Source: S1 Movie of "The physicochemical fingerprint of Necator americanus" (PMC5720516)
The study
The authors examine the surfaces of infective third-stage (L3) larvae of the human hookworm Necator americanus. Each L3 is enclosed in a sheath, the shed cuticle of the previous (L2) stage, which can come off (exsheathment). They compare the sheath with the underlying L3 cuticle using microscopy and surface analysis.

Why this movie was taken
It is one of a set filming larvae on glass with or without a coating of poly-L-lysine (a positively charged polymer), at 20°C or 37°C. Here the glass is uncoated and the temperature is 37°C, chosen to mimic contact with a human host. The larvae are axenic and unstained, filmed with an inverted light microscope (4x, 10x or 20x air objective; which one is not stated). Single greyscale panel; no fluorescent marker, so grey levels carry no molecular information. No clock or scale bar is visible in the two frames checked, and the frame interval is not stated; larvae are roughly half a millimetre long. Many frames in the file are duplicates.

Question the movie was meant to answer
How do the larvae behave on uncoated glass at 37°C, and what, if anything, happens to their sheaths?

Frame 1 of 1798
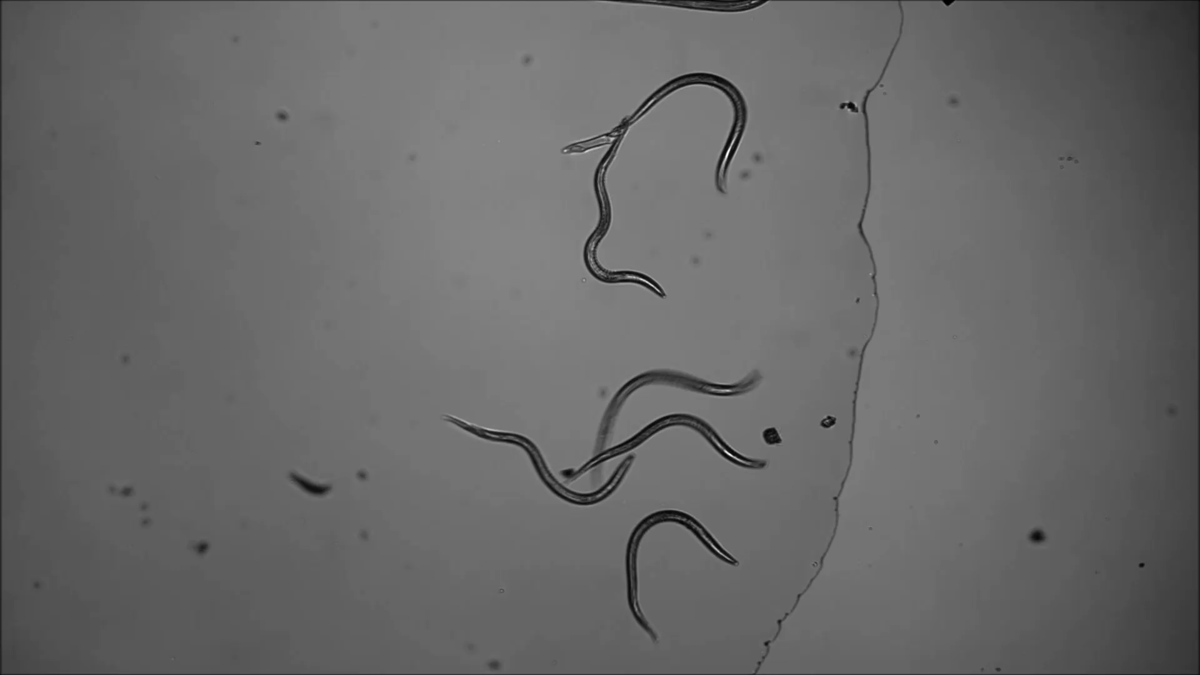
Infective *Necator* larvae are non-feeding worms that live on stored reserves until they meet human skin. Each is a pressurised tube: longitudinal muscles shorten in turn on the dorsal and ventral sides, and the fluid-filled body and elastic cuticle turn that into travelling bends. Outside the L3 cuticle lies the retained L2 cuticle, a loose sheath that protects the larva; most *N. americanus* larvae are thought to leave it just before or during entry into the skin. Skin-penetrating larvae are generally more active at host temperature than at room temperature (PMC10676818). This movie asks whether 37°C also brings the sheath off on bare glass, where no positively charged poly-L-lysine is present to hold the sheath surface.

Several larvae already hold curved or S-shaped postures, as expected of muscles bending the body actively, though one frame cannot show movement. One larva in the lower group is blurred, so it is either swimming above the focal plane or moving quickly. Most bodies are dark and filled with tissue, but some taper to a clear tip, probably sheath extending beyond the tail. Where the two upper larvae meet, a pale, apparently empty, wrinkled tube juts out, about a fifth of a body length long. It is probably loosened or cast sheath, suggesting that exsheathment may have begun before filming; whose sheath it is, and whether it tethers them, remains unclear.

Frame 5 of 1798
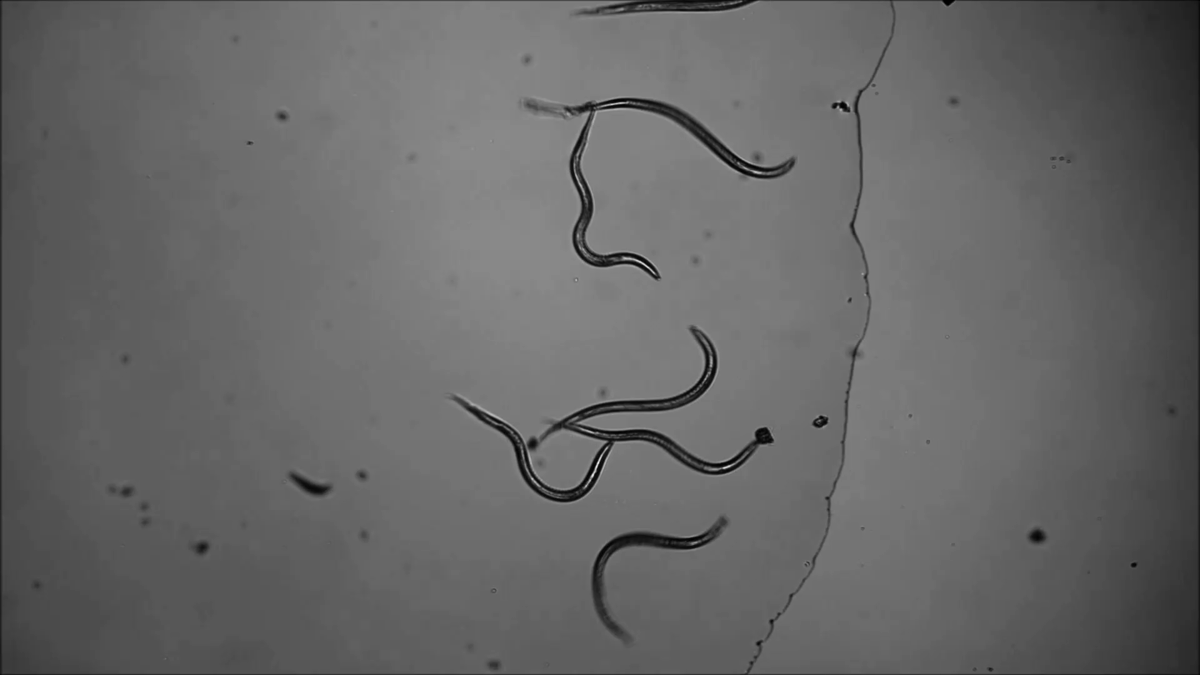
The larvae are actively swimming at 37°C. Alternating dorsal and ventral muscle contraction reshapes most bodies within this short interval: the upper larva opens from an arch into a shallow S, and others exchange one bend for another. The larva that was blurred is now sharp while the lowest has softened, so blur probably reflects motion or lifting off the glass, not a difference in condition.

In the upper pair, the tapered ends stay joined at the base of the pale tube, and junction and tube move together. The lower partner shifts while largely keeping its bends, so it is probably being pulled by its more active neighbour, which supports a mechanical link through entangled sheath. Because the tube moves with the worms, it is not fixed to the glass. The tapered ends in the lower group also stay close, with a dark particle moving alongside them, perhaps stuck to sheath. No new sheath shedding is visible.

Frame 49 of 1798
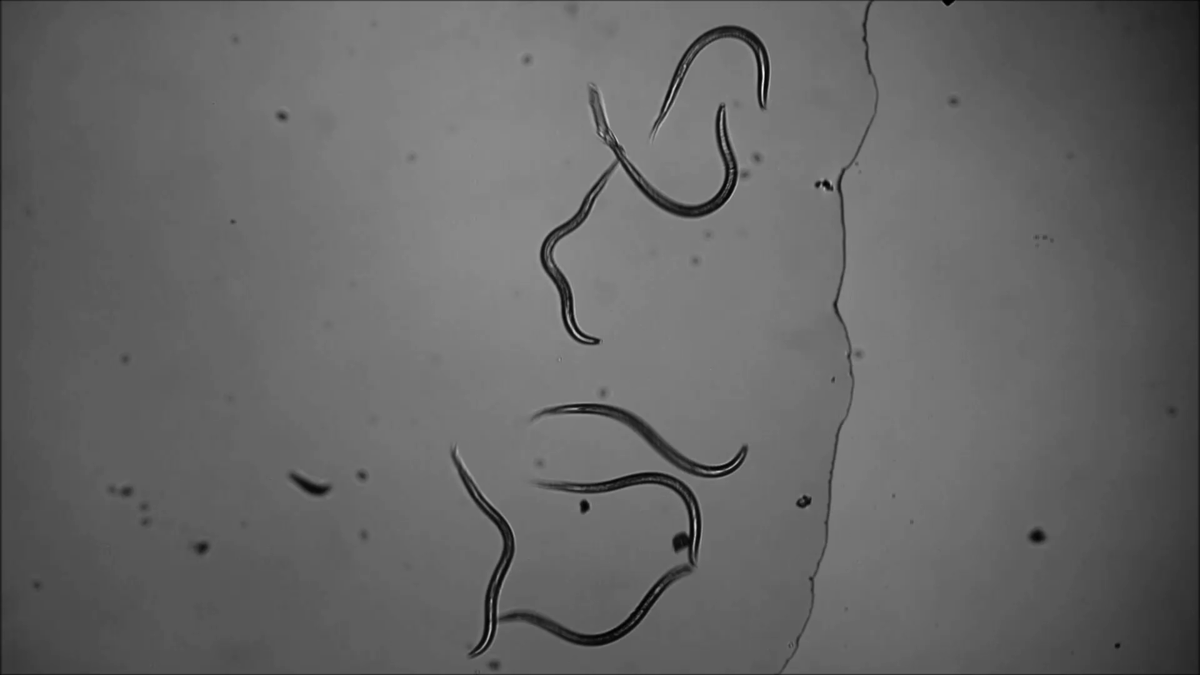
The larvae are thrashing vigorously but getting almost nowhere. Deep C- and S-shaped bends form and reverse along most bodies, and the active tethered larva returns to the same arch about every 18 frames; fluid over smooth glass probably gives them little to push against. One larva shoves a dark particle aside, so the bending does exert force. The downward shift shared by larvae and debris is a slide movement, not migration, and it brings the topmost larva into view.

The upper pair stays tethered through repeated reversals. The pale tube keeps its length and swings in line with the more active larva's tapered end, with its partner's tail meeting it at the crumpled base. The tube could be that larva's own partly shed sheath, but its free end is blunt rather than drawn out like a tail, so a piece of another sheath snagging both tails is equally possible. The partner makes only shallower, tighter bends.

In the lower group, the two crossed larvae separate and the particle near their tails is left behind. The link I suspected there was only overlap. No larva visibly sheds a sheath in this interval, so vigorous movement alone is not stripping it off here.

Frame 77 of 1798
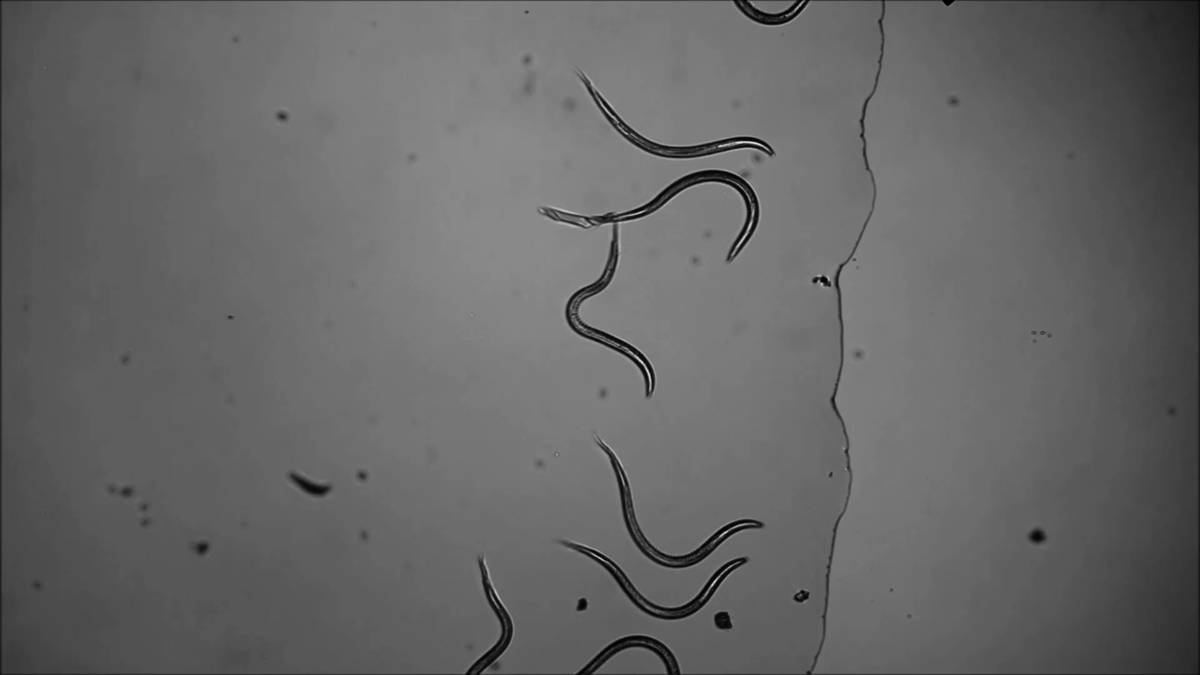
The tethered partner is more active than my last note suggested. It keeps a sharp bend in its rear third on the same side throughout, but its front half curls into a deep hook and then opens into an S. Its body-wall muscles are therefore working, and the fixed rear bend probably reflects a trapped tail restricting the wave, though a sustained local contraction is possible.

The active neighbour reverses its bends repeatedly, and the pale tube swings after its tail, sometimes at an angle to it. A soft, empty sleeve of sheath would behave this way. The tube neither lengthens nor comes free, so pulling by both larvae does not complete exsheathment.

The lower larvae also reverse between arches and U shapes, crossing and separating without becoming entangled. One knocks the large particle aside early on. The shared downward shift is again the slide moving. No larva visibly sticks to the glass, and no new sheath appears.

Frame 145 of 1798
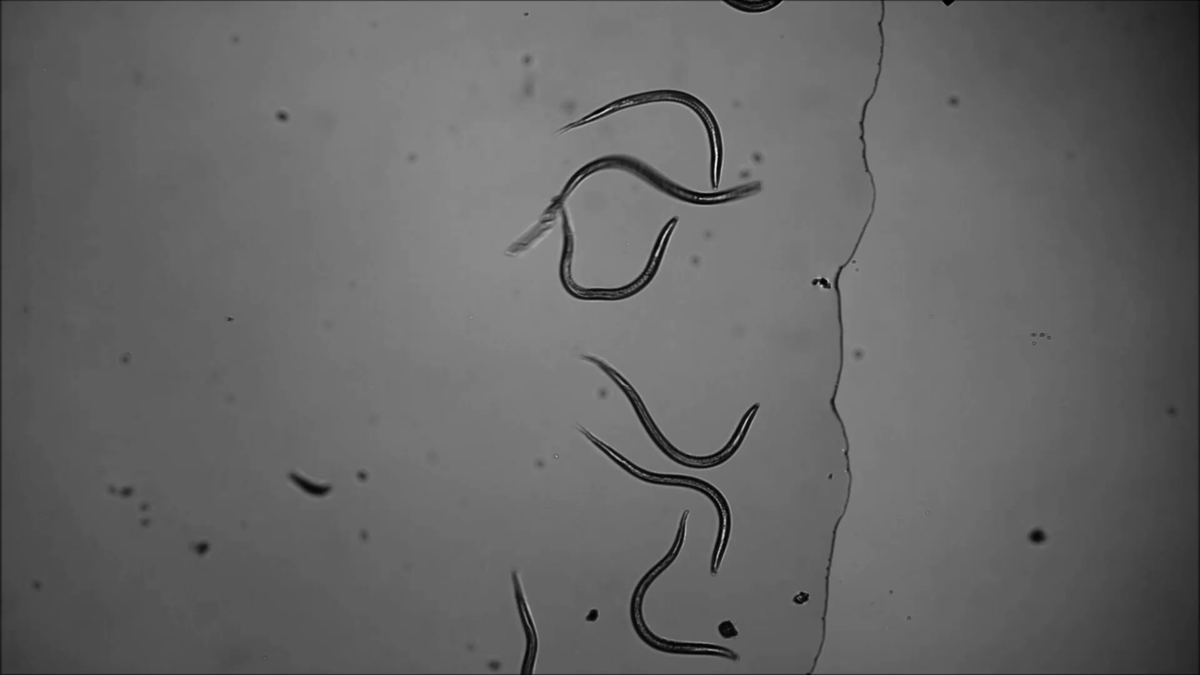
The untethered larvae are now making modest headway, which qualifies my remark that they get almost nowhere. The slide debris stays put this time, yet the two larvae at the top of the lower group shift about half a body length toward the tethered pair, and another comes fully into view below them. They move largely sideways while reversing between arches and S shapes, so this looks like a by-product of uneven thrashing rather than directed crawling. A gentle current could contribute, but the larva at the lower edge does not share the shift.

The tethered pair swings about its junction, and the pale tube sweeps through a wide arc without lengthening or detaching. The partner alternates between U and S shapes but keeps its rear bend on the same side, supporting a trapped tail. Its active neighbour repeatedly touches the larva above and separates again, so contact alone does not entangle them. No new sheath is shed.

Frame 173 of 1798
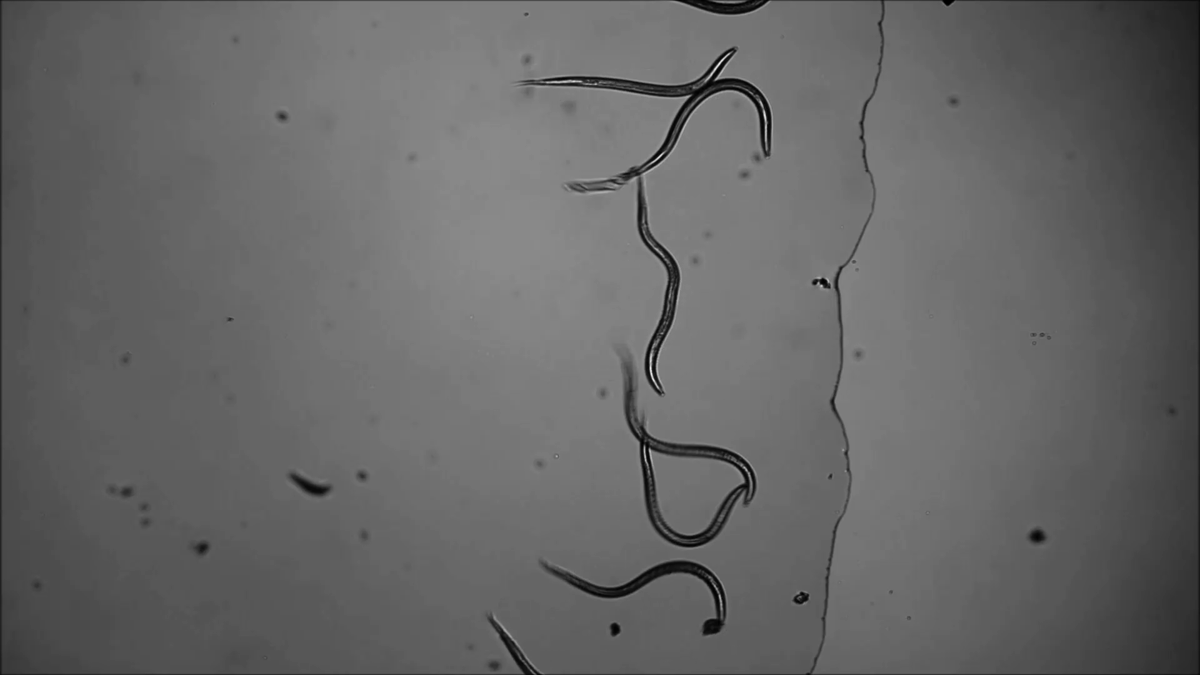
The tethered pair now travels together, so the link transmits force without immobilising them. Their junction shifts about a third of a body length, mostly late in the interval, while the slide debris stays fixed. The move is toward the active larva's blunt, presumably head, end, and the pale tube trails behind, so that larva is probably towing its partner. The topmost larva slides the opposite way, tapered end first, which argues against a uniform current carrying everything.

The partner opens from a U into a long, shallow wave. Its rear bend stays on the same side but flattens, which fits a trapped tail under varying tension better than a fixed local contraction. The tube swings and wrinkles at its base without clearly lengthening or detaching, so towing does not finish exsheathment.

The lower larvae cross repeatedly, and one briefly overlaps the partner's head end before parting. The small particle near the lowest larvae moves back and forth, probably pushed by contact or by fluid they stir. No new sheath is shed.

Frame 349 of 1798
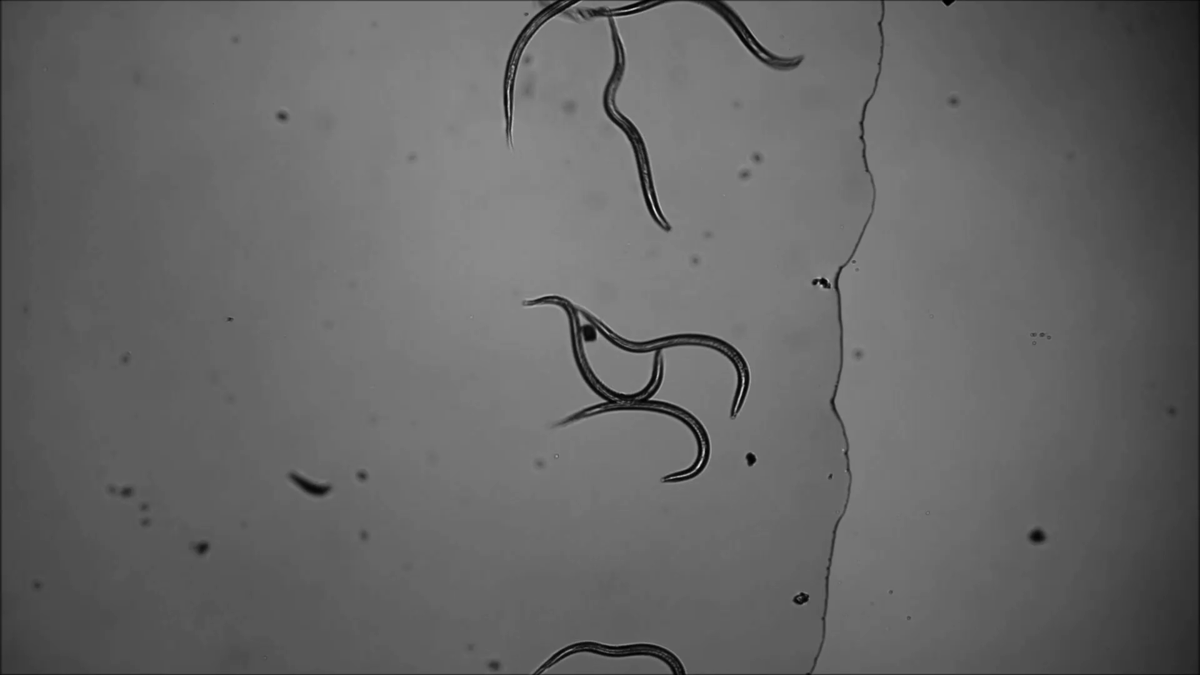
Fluid flow now probably carries the larvae as much as their own thrashing does. The tethered pair, the lower three larvae and two loose, lifeless particles all shift the same way along the slide, fastest near the end, while debris stuck to the glass stays put. My towing explanation is therefore weaker. The topmost larva's tail shows no matching net shift, so the flow is uneven; it could be a local current or fluid stirred by the worms.

Both tethered larvae keep bending strongly. The partner cycles between a U, a hook and a shallow wave, with its rear bend still on the same side. The tube swings and crumples at its base without lengthening. In sharp views it is a narrow sleeve ending in a small, blunt tip; it looks wide only when swinging blurs it. The tail end of a cast sheath should be drawn out to a fine point, as it is in the companion movie of a larva exsheathing on coated glass, where the front end is a blunt sleeve. This tube therefore looks more like the front end of a sheath, probably snagging both tails, than a sheath trailing from one worm's tail.

The lower larvae overlap and part repeatedly without sticking, and none visibly sheds a sheath.

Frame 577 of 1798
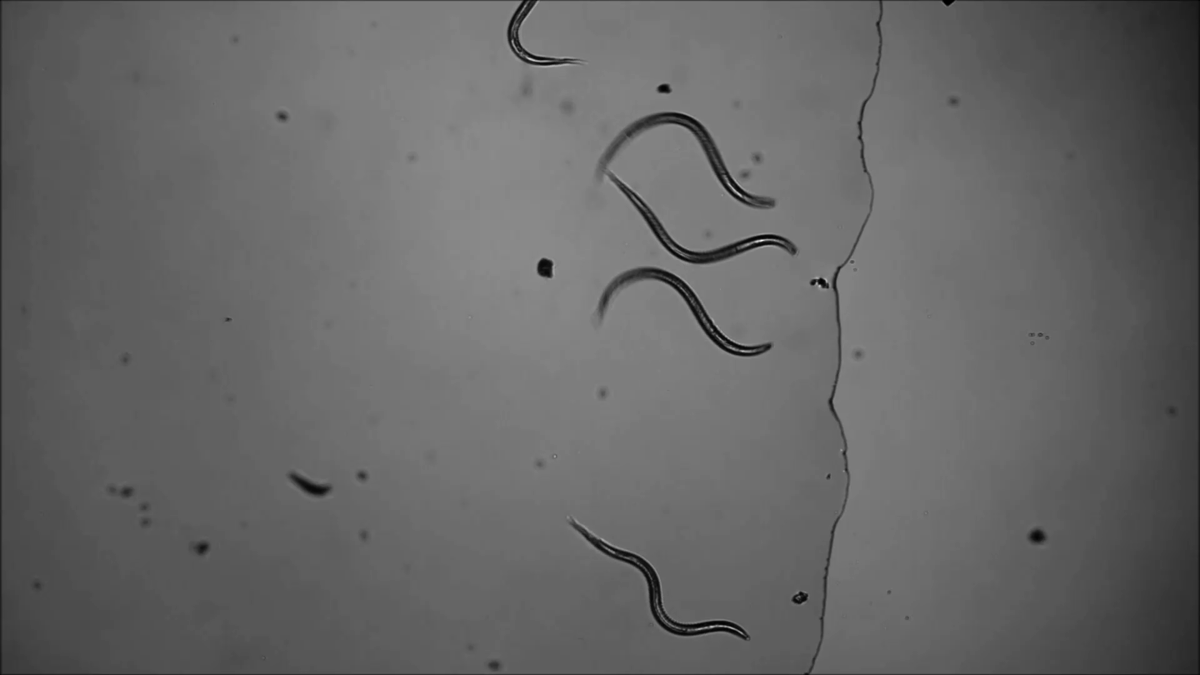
Drift carries the larvae sideways while they keep thrashing, and the tethered pair leaves the field near the end, its tube still attached to the tails when last clearly seen. Whether that pair finishes exsheathing can no longer be followed here. The lower three larvae shift by more than half a body length across their own long axes, blunt ends not leading, which fits drift better than directed swimming.

The fluid movement looks local. A small particle travels among the larvae and overtakes them, whereas the larger particle, also loose before, soon stops beside their path, either settled on the glass or outside the flow. The worms' own stirring could explain this, though a narrow current remains possible.

The lower three repeatedly cross, and one overlaps the tethered partner's head before parting. A further larva drifts fully into view, bending freely. None sticks to the bare glass or visibly sheds a sheath, so warmth and vigorous bending have not yet caused visible exsheathment in these larvae.

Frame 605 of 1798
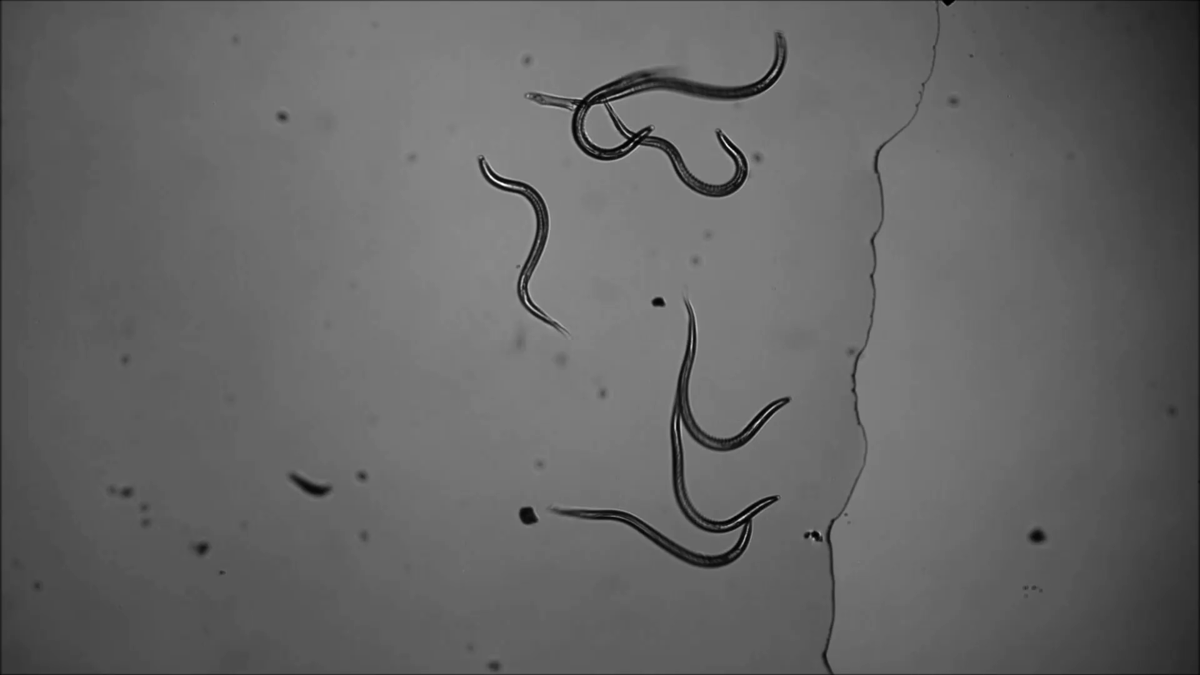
The microscope slide is moving again, bringing the tethered pair back into view; the larvae themselves make little net progress. The swimmers, the large particle, the debris beside the long wavy line (probably the edge of the liquid) and the line itself shift together, while several dark specks stay fixed in the field, so those specks are in the optics. The debris at the liquid edge now moves with the slide, so it is a true glass-bound reference.

The pale tube remains at the pair's junction, still short, its free end blunt, so prolonged bending by both larvae has not freed them. A third body now crosses that junction, its front curled into a tight hook; one crossing cannot show whether it is caught.

The lower three reverse between arches, U and S shapes, and their tails and heads cross, part and cross again. Active muscles and brief contact thus do not bind them. Beside them, the topmost larva, until now visible only by its rear, comes fully into view with a clear, drawn-out tail tip, probably intact sheath, and I see no new shedding.

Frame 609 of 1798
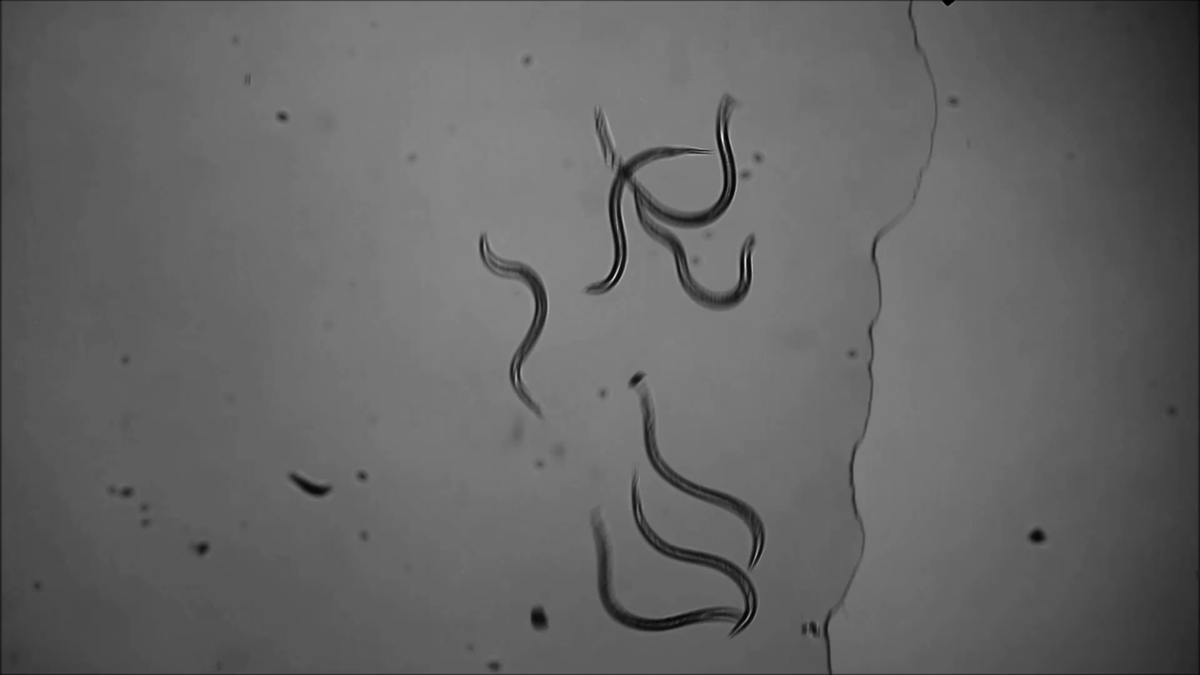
The larvae keep alternating dorsal and ventral contractions, and most bends reverse within these few frames while the slide is still sliding beneath the lens. The third body at the junction is now readable as a separate larva. It unrolls its hooked front into an S, and its tapered tail swings free, so its tail is not trapped like the others. It still crosses the junction at roughly the same stretch of body, so it may be lightly caught, or simply overlapping.

The active neighbour bends from a shallow wave into a deep U, and the pale tube swivels sharply at its base without clearly lengthening or coming off. The partner keeps its U shape.

In the lower group, arches become nearly parallel S shapes and the upper two part, showing again that contact does not bind them. The uppermost's tail sweeps against the small particle, probably pushing it. The larva to their side barely changes posture, so activity varies even at 37°C. No new sheath appears.

